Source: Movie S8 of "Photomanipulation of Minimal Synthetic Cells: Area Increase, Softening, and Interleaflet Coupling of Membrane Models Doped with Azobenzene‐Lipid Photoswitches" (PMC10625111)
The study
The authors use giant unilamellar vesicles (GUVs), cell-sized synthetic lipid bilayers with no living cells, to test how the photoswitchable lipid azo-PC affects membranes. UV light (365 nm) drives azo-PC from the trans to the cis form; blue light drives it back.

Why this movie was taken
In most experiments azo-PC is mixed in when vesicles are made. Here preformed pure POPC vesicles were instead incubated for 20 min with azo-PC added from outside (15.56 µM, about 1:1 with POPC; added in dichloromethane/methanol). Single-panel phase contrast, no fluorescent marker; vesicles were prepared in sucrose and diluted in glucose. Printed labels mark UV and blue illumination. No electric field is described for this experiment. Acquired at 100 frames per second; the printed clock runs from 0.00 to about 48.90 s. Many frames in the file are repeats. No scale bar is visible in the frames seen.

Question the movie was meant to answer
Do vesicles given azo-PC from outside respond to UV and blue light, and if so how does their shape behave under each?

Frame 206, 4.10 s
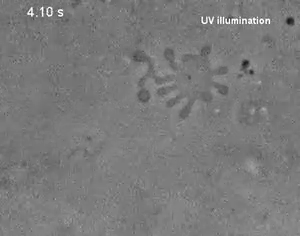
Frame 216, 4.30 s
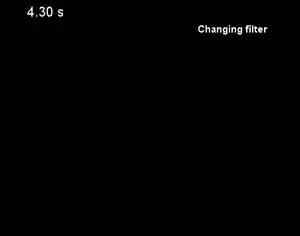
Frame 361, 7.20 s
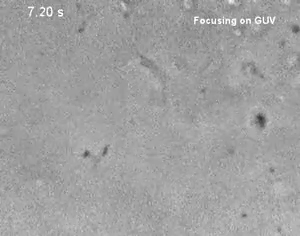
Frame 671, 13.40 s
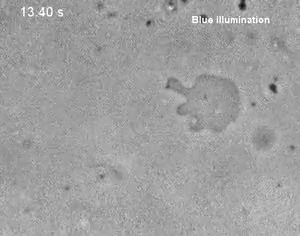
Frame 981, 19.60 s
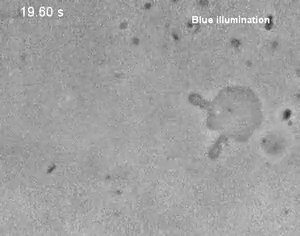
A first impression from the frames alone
Blue light is followed by a delayed, one-sided lobing of a vesicle that had already rounded up. Seen: the vesicle is near-round with one protrusion and a low bulge at about 8.7-9.8 s. Over the next 4 s it becomes more irregular, with clefts and several lobes by 12.6-14.0 s. One lobe then becomes a necked bud by about 16.2 s. Established: cis-to-trans switching shrinks area per lipid, so a steady loss of excess area would be the simple expectation. Inference: a slower process follows the fast switching, such as leaflet mismatch of changed sign, lipid flow from stored membrane, azo-PC exchange with grains or bath, or a slight osmotic volume loss. The lag of seconds contrasts with the UV response, which takes about 0.1 s.

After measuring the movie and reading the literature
Vesicle rounds, then re-lobes under blue light
In one artificial membrane bubble, blue light was followed by a nearly round stage and then, a few seconds later, by new lobes on one side; a second bubble printed in the paper is smooth under blue light, so this may not be general.

The tests that would settle the cause, 3D area and volume, a logged shutter, a refocus with no blue light and repeat vesicles, cannot be run on these files. What follows is one vesicle in one blue phase, and the only other externally loaded vesicle printed under blue is a smooth oval (Fig 6B).

A vesicle that has just drawn in its UV arms might be expected to stay round under blue light. This one does not. Its outline shows a near-round body of about 2650 px² with about 306 px² of protrusion at 9 s. By 13 s the body is about 2250 and the protrusions about 590; by 20 s the protrusions are about 650. Perimeter grows from 240 to about 280 px while projected area stays within about 4%. The relief is mainly on the left and lower left, where a lobe separates at about 12.3 s and becomes a bud by 16 s. The description stands. Focus looks steady from about 10 s, by a fixed mark and by rim contrast, and there is no splice.

The inference needs two corrections. Arms are still visible at 7.2 s and the outline is round by 7.5-8.0 s, out of focus and before the 8.7 s label, so the label does not time the response. Nor was the wall featureless: a loop lies on that side from 7.4 s, a co-moving bright pocket appears at about 9.5-9.8 s, and that pocket becomes the cleft at about 12 s. Part of the lobing is the appearance of membrane already folded or out of plane.

Late perimeter, body and protrusion areas lie near the pre-UV values, but a forked stalk has become two separate protrusions, so the shape itself is not restored. The best reading, about 50%, is fast switching followed by slow redistribution of leftover excess membrane. Lobes swinging into view (30%), a transient leaflet mismatch (10%) and volume or lipid exchange (8%) stay open. The paper itself warns of flattened vesicles, so one plane cannot decide.

The paper says only that protrusions retract under blue, and its Fig 6A panel appears to precede the lobes. Its UV movies show shape trailing light by seconds, and PMC6096984 reports slow bud re-adsorption under blue. Slow shape relaxation is therefore familiar. What is left is the round-then-lobed order, seen once.

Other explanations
1. Existing out-of-plane lobes swing or roll into focus with no growth (about 30%). For: the left-wall loop and pocket predate the lobes; the vesicle drifts about 45 px and a dark inclusion moves inside it. Against: the original protrusion keeps nearly the same bearing, and the body's projected area falls by about 14% while protrusions double.
2. Transient leaflet-area mismatch of reversed sign, an inward pocket that later everts (about 10%). For: the bright pocket precedes the lobes and opens as a cleft. Against: a bright pocket is equally a phase halo between body and overlapping lobe; nothing here measures leaflet slip.
3. Osmotic volume loss, azo-PC exchange with grains or bath, or flow (about 8% together). For: drift and grains are present; taking the body as a sphere it would lose about 21% of volume (arithmetic), more than the lobes gain. Against: the paper itself warns that GUVs can be flattened, so the sphere is unsafe; interior contrast shows no trend.
4. Focus drift, splice or segmentation artefact as the whole cause (about 2%): contradicted by the mark, rim contrast and brightness series, though the mark is uneven before 10 s.

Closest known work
Nearest: PMC10625111 (source, opened): same vesicle, same reversal; reports only retraction under blue, and slow bud re-adsorption for UV.
PMC6096984 (opened): water-soluble F-azo, GUV buds form under UV and are re-adsorbed under blue over about 2 min; same slow shape response, no re-lobing in the passages read.
PMC9536078 (opened): photolipid added by fusion, budding under UV-A, spherical contour restored by green light.
PMC11187966 (opened): 1:1 POPC:azo-PC, UV-made inward nanotubes reversed by blue.
PMC9780837 (opened): externally added azo amphiphile, original shape regained within seconds after UV stops.
Left as new: only the round-then-lobed order under blue in one vesicle. Passages, not whole papers, were read.

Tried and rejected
- First two segmentations lost the pale interior in many frames; replaced by a seeded core with local background, which still drops the first protrusion in some frames.
- The travelling bright spot as an invagination or rolling marker: it is static in the lab frame.
- 'No lobes anywhere at 8.7 s': the left-wall structure is seen in other focal planes, which partly meets the first reader's own refuting condition.
- Timing blue from the printed label: retraction is visible before it.
- 'Returns to its pre-UV shape': narrowed to similar scalar measures, because a forked stalk became two separate protrusions.
- 3D area and volume cannot be had from one plane.
- Two searches found no paper describing this sequence; weak evidence in an open subset.

